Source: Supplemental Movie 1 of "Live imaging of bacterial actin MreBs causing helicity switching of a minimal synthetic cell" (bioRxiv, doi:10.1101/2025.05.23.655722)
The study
The authors express MreB4 and MreB5, actin homologs from the helical swimming bacterium Spiroplasma eriocheiris, in the wall-less minimal synthetic bacterium JCVI-syn3B (derived from Mycoplasma mycoides), and study their roles in cell shape and movement.

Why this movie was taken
Earlier strains had low MreB expression, so the promoter was replaced by the native one found upstream of MreB4 in S. eriocheiris. The movie shows fields of living cells in six panels. Rows, top to bottom: MreB4 and MreB5 together, MreB5 alone, MreB4 alone. Left column: previous promoter (Ptuf in the top row, Pspi in the other two). Right column: Pnat, which appears to be the native promoter. The images are greyscale transmitted light, apparently phase contrast, with cells dark; no fluorescent marker is shown. Printed text under the top row is part of the figure. No scale bar or clock is printed. The general methods give capture at 30 frames per second, but the rate for this movie is not stated.

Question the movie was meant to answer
Do cell shape and movement differ between the two promoters, for each combination of MreBs?

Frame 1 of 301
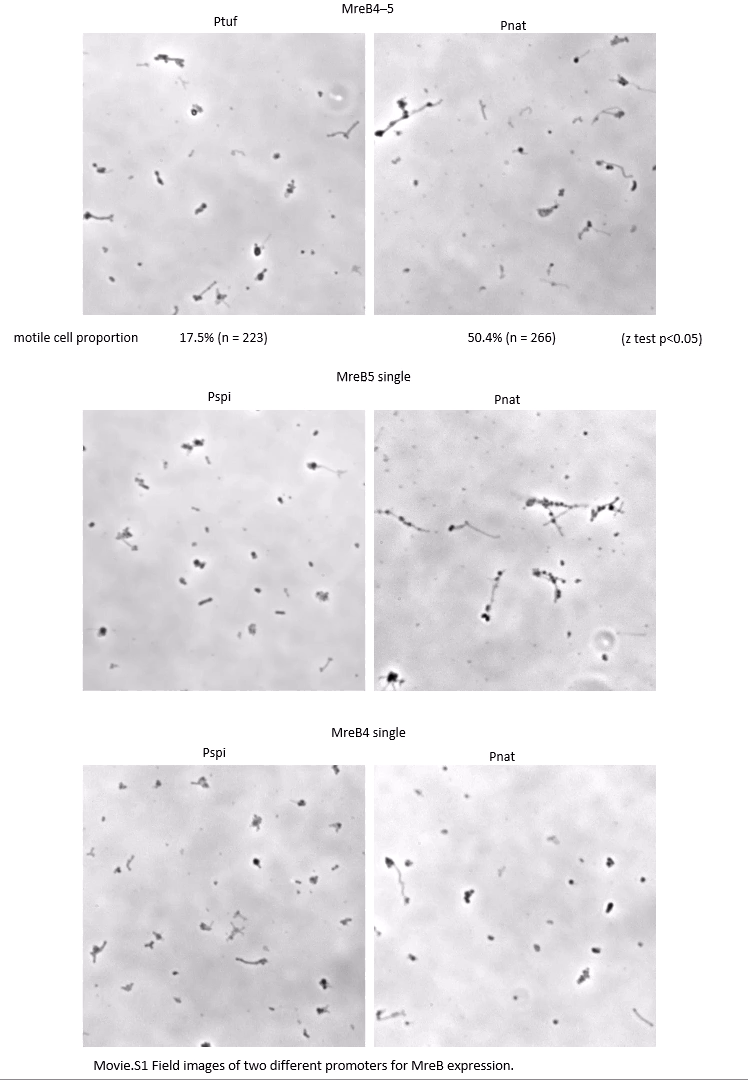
Each cell here is a minimal bacterium bounded only by a membrane. Without a wall, its shape depends on membrane tension, division and any internal scaffold, and the parent syn3B, which has no MreB of its own, is usually roundish and non-swimming. MreB4 and MreB5 are ATP-hydrolysing actin homologs that polymerise into filaments. In Spiroplasma, filaments beneath the membrane are thought to hold the cell in a helix, and changes in them probably switch its handedness; the resulting kinks travel along the body and push against the fluid. The experiment asks whether the native promoter, intended to raise MreB supply, yields more elongated or moving cells, and which MreB is needed.

At the start, shape already varies within every strain. MreB5 cells under Pnat form long, thin threads studded with rounded bodies, whereas their Pspi counterparts are mostly compact, with a few short rods and tailed cells. Such beads could be cell bodies joined by incomplete division, attached neighbours, or membrane swellings. With both MreBs, Pnat cells include many slender, curved forms; MreB4 cells under Pnat remain mostly compact. One field per strain cannot establish a promoter effect, and a still cannot show swimming: the printed motile fractions, 17.5% versus 50.4%, are the authors' counts.

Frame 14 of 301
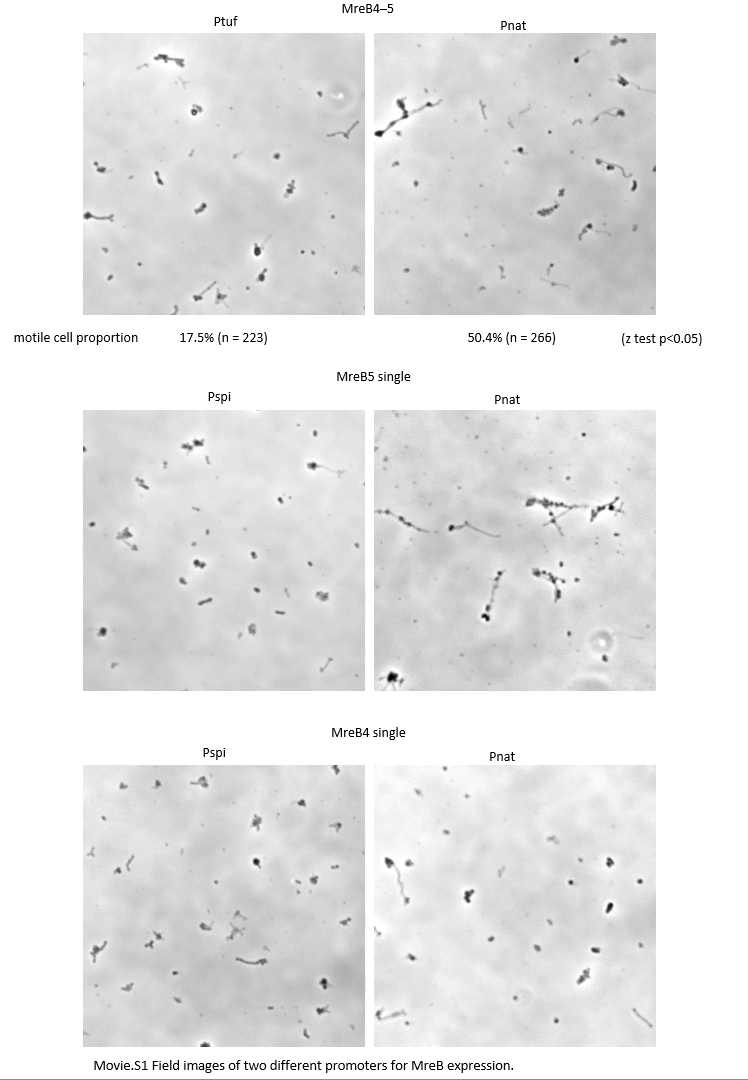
Cells carrying both MreBs are the ones visibly changing pose. Under Pnat, a thick cell or small cluster near the middle of the field goes from a compact wedge to a longer, wavy outline, and a slender hooked cell above it loosens its curve. Under Ptuf, one thin arched cell shortens to a small spot with little tail, perhaps by turning end-on. Thirteen frames (under half a second if the movie runs at 30 frames per second) is far too short for growth or division, so these are bends or rotations of existing cells. MreB filaments changing curvature or twist beneath the membrane could drive them, but so could Brownian tumbling of a loosely held cell; repeated, directional bending would favour the filaments.

The beaded MreB5 threads under Pnat keep their outlines, as do most MreB4 cells. MreB5 cells can therefore be elongated without visibly moving, although attachment to the glass could also hold them still.

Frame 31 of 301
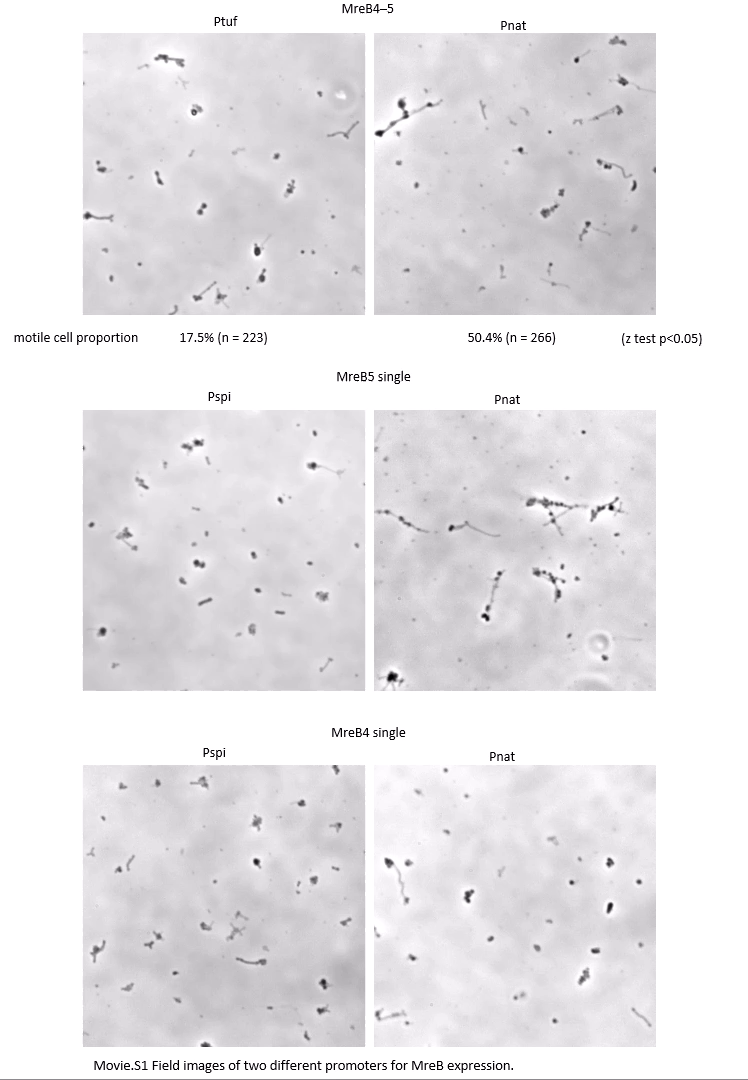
Cells with both MreBs keep changing pose, and under Pnat the change now reverses. The thick cell or cluster that had stretched into a wavy outline draws back into a compact form, mostly late in the interval, and the slender cell above it curls again after loosening. Reversal fits MreB filaments cycling between curvature or twist states beneath a flexible membrane, but a cell rocking in and out of the focal plane would also look longer and then shorter. Neither cell travels far, so this is not yet swimming. Under Ptuf, one small central cell re-forms as two joined bodies, while most neighbours hold still.

MreB5 cells offer a useful comparison. Under Pspi, a free short rod swings to a new angle while staying straight, as expected of passive Brownian rotation of a stiff body. The Pnat threads remain fixed in outline. MreB5 can thus accompany elongation without visible bending here. MreB4 cells mostly stay put, apart from one faint cell that appears to drift or turn through focus.

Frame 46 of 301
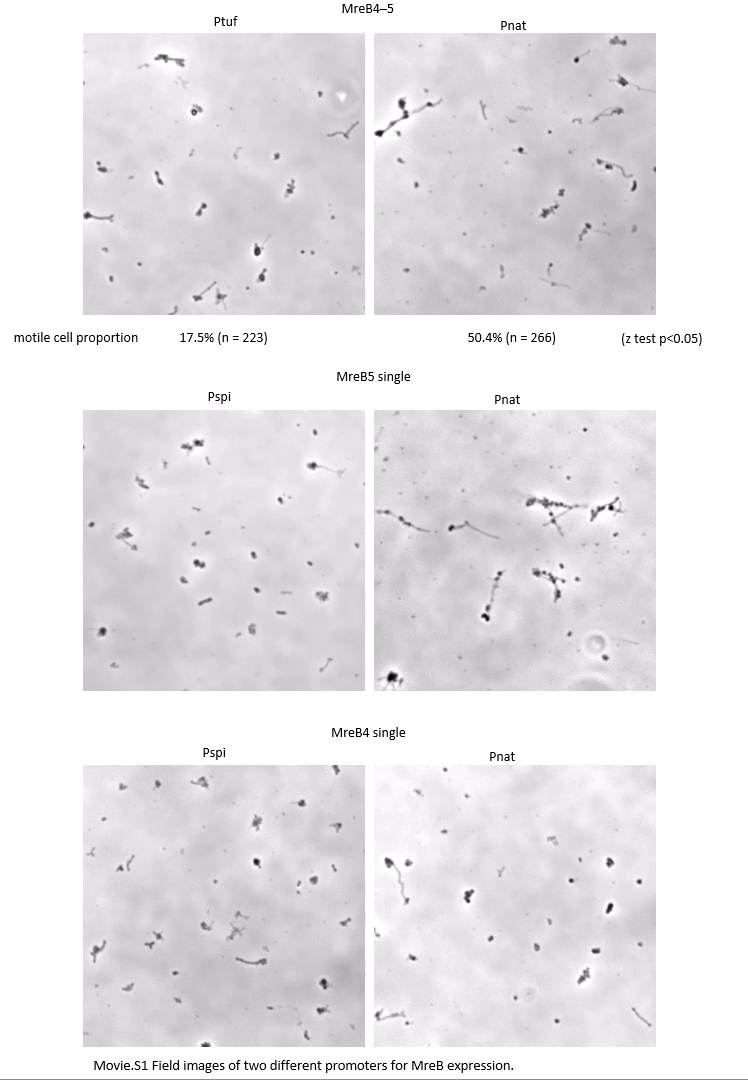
Cells with both MreBs go on flexing in place. Under Pnat, the thick cell or cluster that had drawn in loosens again into a longer, more jagged outline, and the small curled cell above it opens into a shallow arch. Stretching, compaction and renewed stretching fit MreB filaments repeatedly changing curvature or twist beneath the soft membrane. Rotation through the focal plane remains possible, and neither cell makes clear headway: without coordinated kinks travelling along the body, bending may yield little net thrust. Under Ptuf, the two-bodied central cell closes into a more continuous short form, a modest change that rotation could also explain.

MreB5 threads under Pnat still hold their shape, so their elongation remains uncoupled from visible bending. Among MreB4 cells, the faint Pnat body blurs from a spot into a ring beside a dark neighbour that stays put, as expected of something loose drifting out of focus. Under Pspi, a short rod swings to a new angle and a wedge-shaped cell shifts slightly, while the rest hold still. These look like passive jostling rather than swimming.

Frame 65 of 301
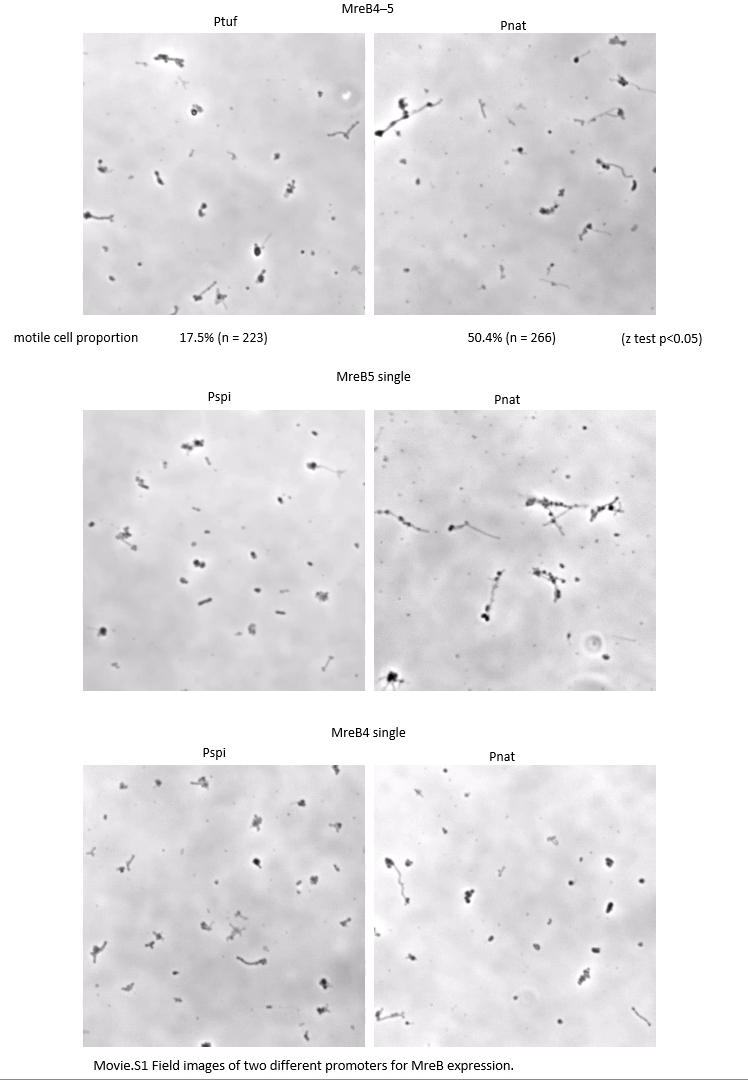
Cells with both MreBs under Pnat show the clearest shape changes again, now in more than one cell. The thick cell or cluster goes from a jagged outline to a smooth, hooked arc, passing through a compact wedge on the way. Nearer the field edge, a slender cell that was folded into a short zigzag now reaches out as a longer, thinner process while its dense end stays in place. Such unfolding fits a flexible body straightening as its MreB filaments change curvature or twist, with the dense end probably held to the glass. Rotation of a coiled body into the focal plane could look similar. Neither cell makes net headway.

Under Ptuf, the small central two-bodied cell bends into a short curve, so reshaping is not exclusive to Pnat. MreB5 threads under Pnat keep their outlines. MreB4 cells mostly hold theirs, while the faint ring-like Pnat cell shifts and fades, consistent with passive drift through focus.

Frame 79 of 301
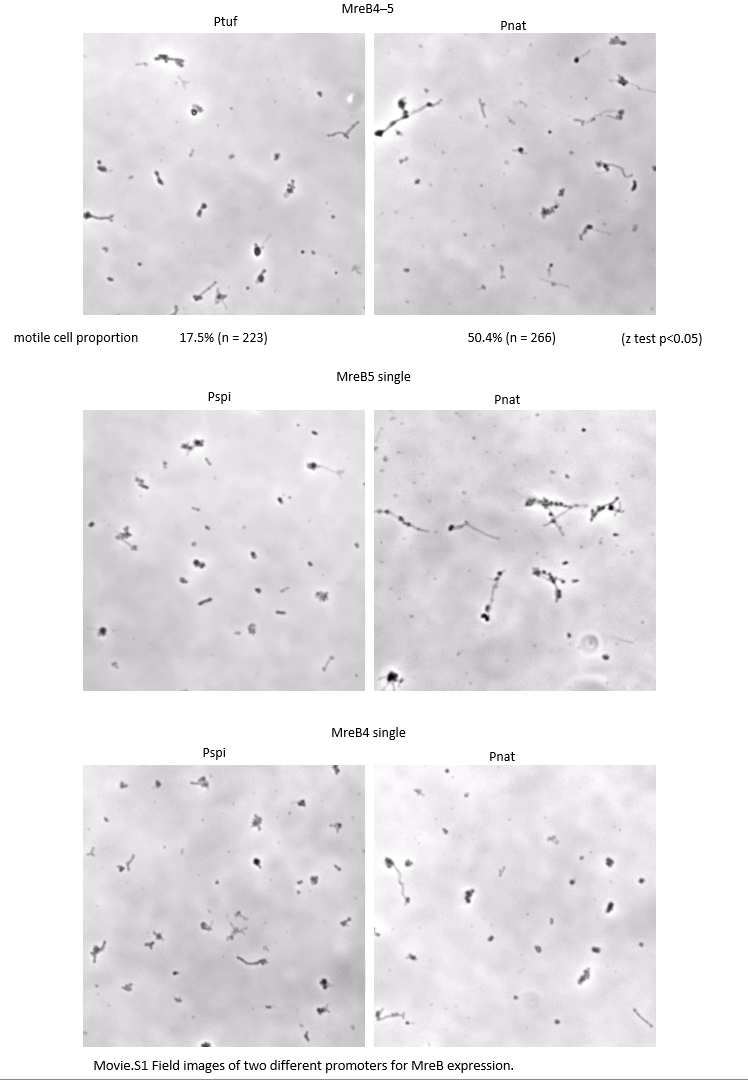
Cells carrying both MreBs continue to reshape. Under Pnat, the thick cell or cluster briefly throws out a thin, beaded limb from its free end, which then folds down and is gathered into a short, ragged form, while the end beside its small neighbour hardly moves. The earlier compact poses may therefore be a free limb folding back over a fixed body. Near the field edge, one strand of a looped cell comes loose from the shaft it had been lying against and now hangs free from the dense end. The two cells do not move in step, which argues against a shared flow driving both. A free limb could be bent by MreB filaments switching curvature, or thermally as a soft tether. Under Ptuf, the small central cell loses its curve and again shows two joined bodies.

The single-MreB strains give the contrast. The MreB5 threads under Pnat stay fixed in outline, and an MreB4 cell under Pnat with a long wavy process keeps its undulations nearly unchanged. A wavy shape alone is therefore not evidence of active wave propagation.

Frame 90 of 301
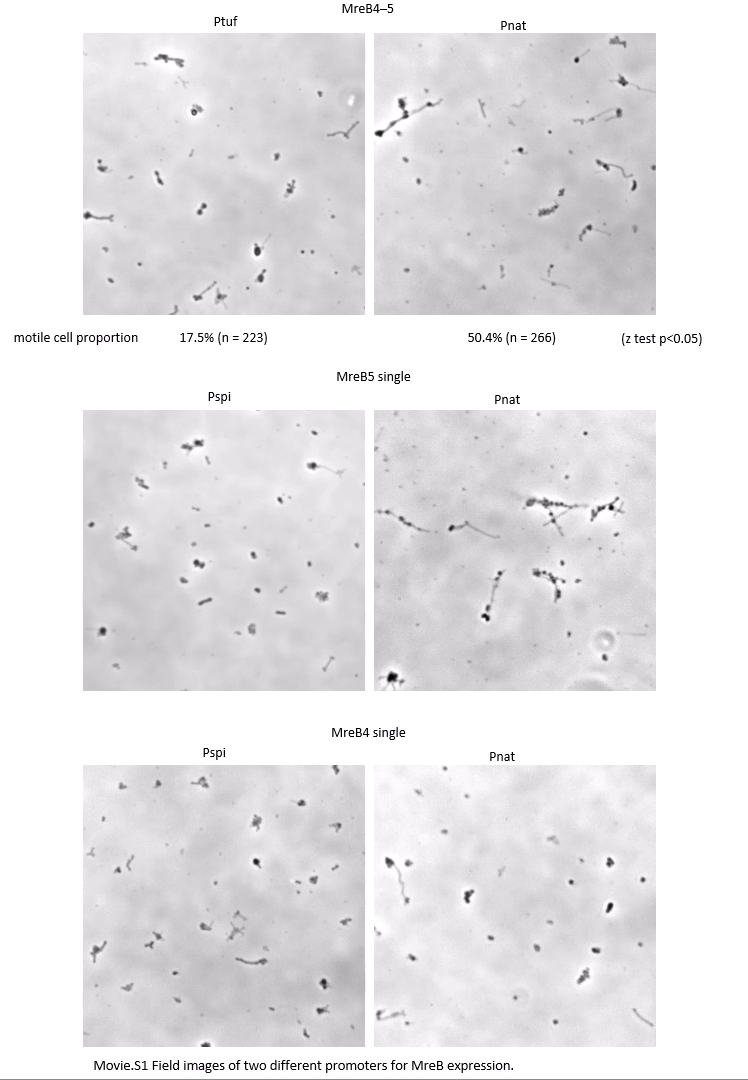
Cells with both MreBs under Pnat remain the most changeable. The thick cell or cluster recovers from its ragged form into a smooth, hooked arc, then shortens and straightens at the end, staying in about the same place. Its return to an arc suggests a preferred curved state, perhaps set by MreB filaments under the membrane, although a tethered, curved body rocking through focus could recur in the same way. Near the field edge, the strand that had come loose swings out from the dense end and back alongside the shaft. Swinging about a fixed base fits rotation of a free part; in earlier syn3B cells carrying seven Spiroplasma genes, unattached parts of glass-bound cells rotated with reversals (PMC9710875). Here one brief swing could equally be thermal. Ptuf cells change little.

The MreB5 Pnat field and both MreB4 fields start over at this frame, with every object back where it was in frame 1. The sudden shift of the ring beside the MreB5 threads and of a small forked MreB4 Pspi cell are therefore not cell behaviour. Before the restart, the ring had only drifted slowly and the beaded threads had kept their form.

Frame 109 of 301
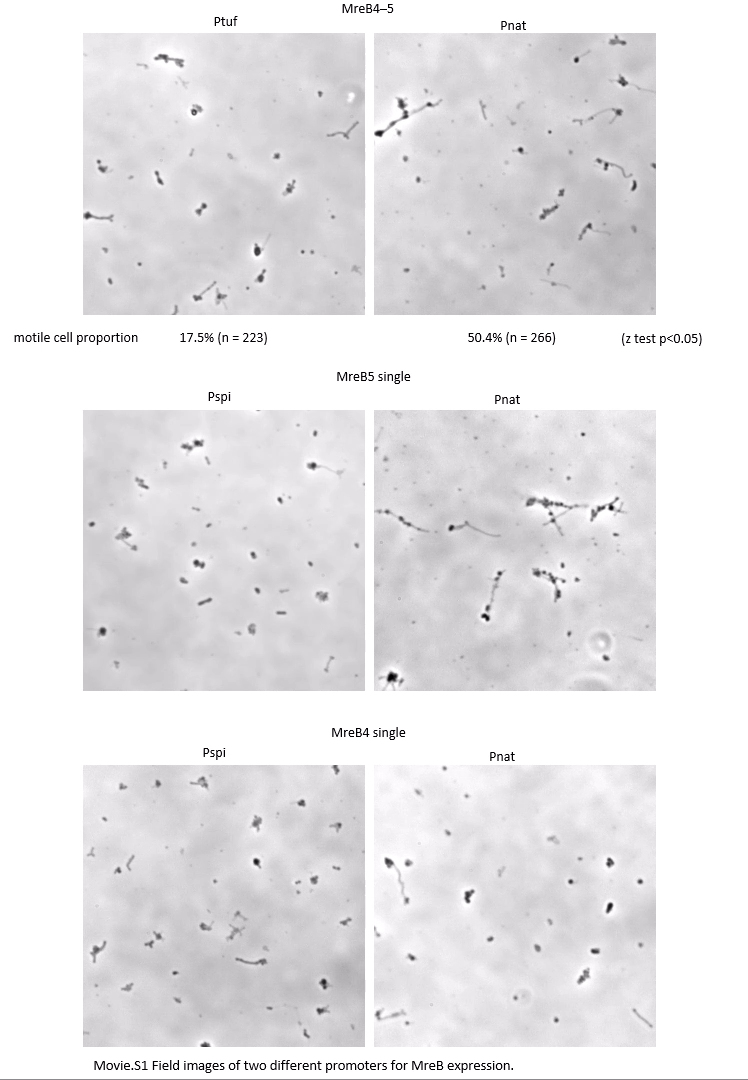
Cells with both MreBs under Pnat go on bending and reorienting without clear travel. The thick cell or cluster turns from a flat, ragged bar to a steeper, stepped outline, changing pose more than once on the way, so its recent arc was not a lasting state. The small slender cell above it curls into a hook again. Near the field edge, the free strand swings away from its shaft until it points obliquely across it, while the dense end stays put. Such repeated reversals suit MreB filaments cycling through curvature or twist states, although tethered bodies rocking in three dimensions are not excluded. Under Ptuf, the two-bodied central cell again becomes more continuous.

MreB5 cells under Pspi still show stiffness rather than bending: a loose rod swings to lie flatter while staying straight, probably by Brownian rotation. The MreB5 Pnat and MreB4 fields are now repeating their opening frames, so their steady threads, drifting ring and compact cells add no new evidence of stability.

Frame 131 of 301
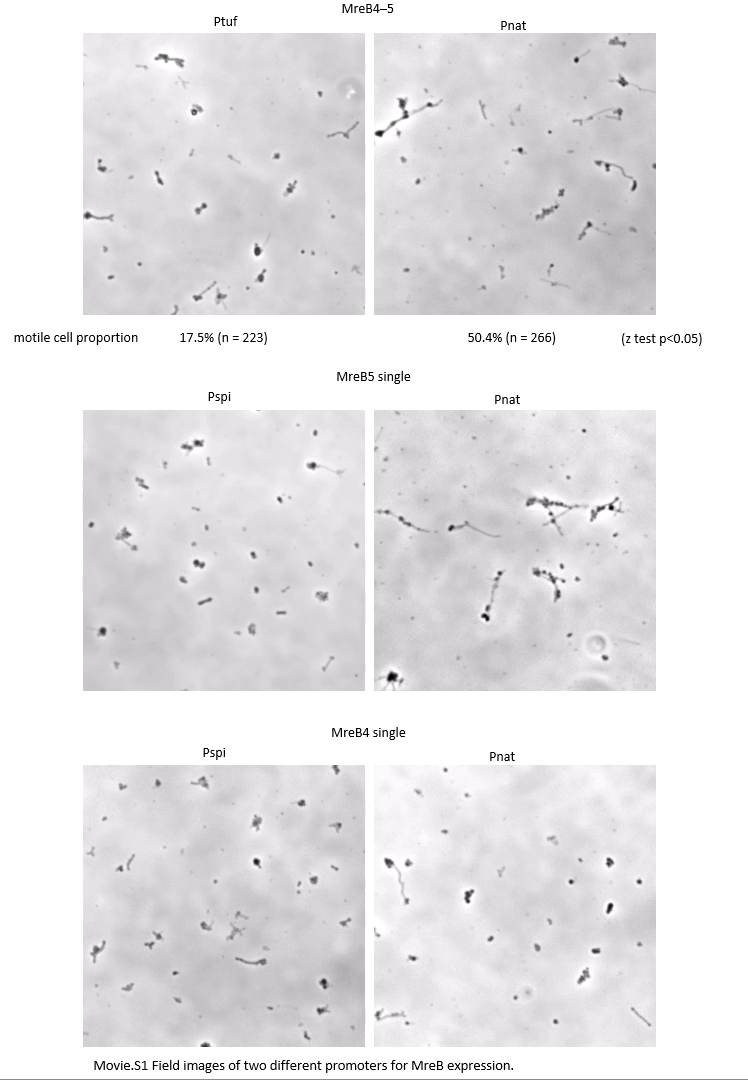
Cells with both MreBs under Pnat keep flexing without net travel. The thick cell or cluster throws out and curls a free limb before settling into a flatter, bumpy arc. Toward the field edge, a slender curved cell bends its free end down until it meets, or overlaps, a dense neighbouring body. Because this bend changes one end while the rest stays put, whole-cell rotation explains it less easily than a local curvature change, perhaps from MreB filaments acting there; a thermally wagging free end remains possible. Under Ptuf, a small slender cell unfolds a thin tail from its dense head, so flexible or turning cells occur there too, but most neighbours change less.

MreB5 alone again gives stiff behaviour: a free Pspi rod swings from nearly flat to oblique while staying straight, consistent with Brownian rotation. The MreB5 Pnat threads and the MreB4 fields are still repeating frames already seen, so nothing new can be read from them.

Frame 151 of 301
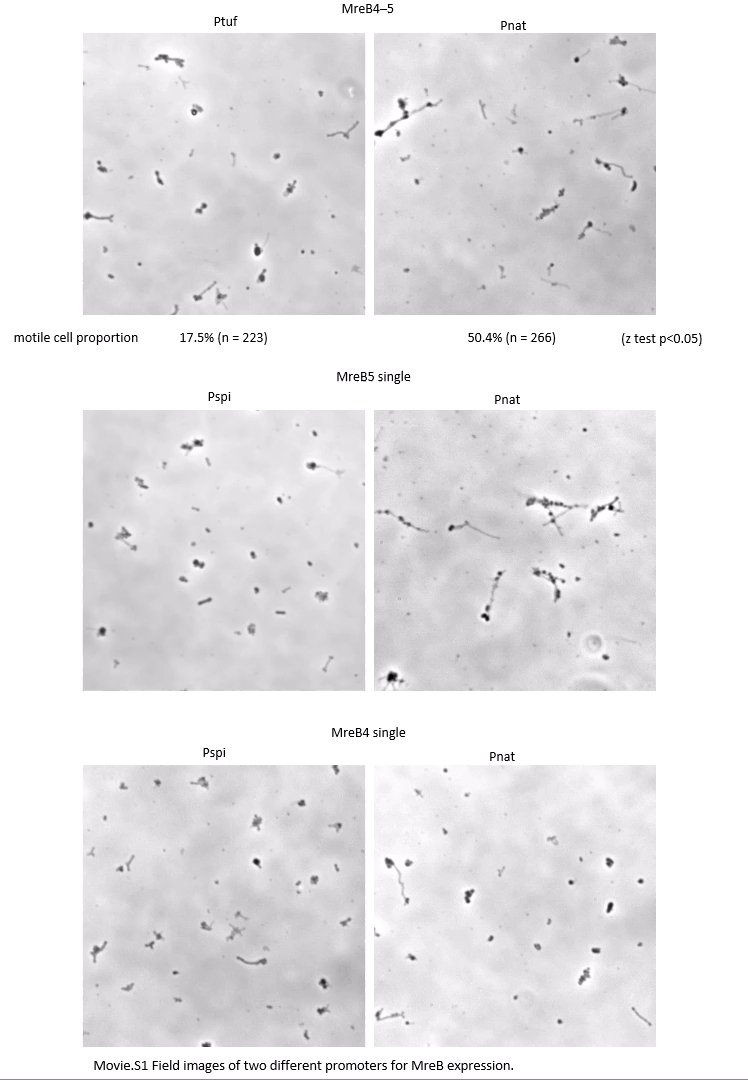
Cells with both MreBs under Pnat still reshape in place, and one local bend now reverses and then recurs. The slender curved cell whose free end had met or overlapped a dense neighbour pulls back, leaving a gap, and then swings its tip close again, so the two were probably only touching or overlapping. A free end that flicks to and fro fits MreB filaments changing local curvature, but an elastic, tethered tail wagging thermally would do the same. Nearby, another slender cell lies straighter, and the thick cell or cluster curls its free limb, then draws it into a thin, tapered point. The small slender cell above the cluster does gain ground: it lengthens and now lies close to a faint neighbour, most of a body length from where it began. Specks elsewhere in the field wander in different directions, so bulk flow is unlikely, but swimming and diffusion cannot be told apart. Under Ptuf, one small slender cell becomes shorter and more upright, most simply by turning partly end-on.

The MreB5 Pnat and MreB4 fields repeat earlier frames.

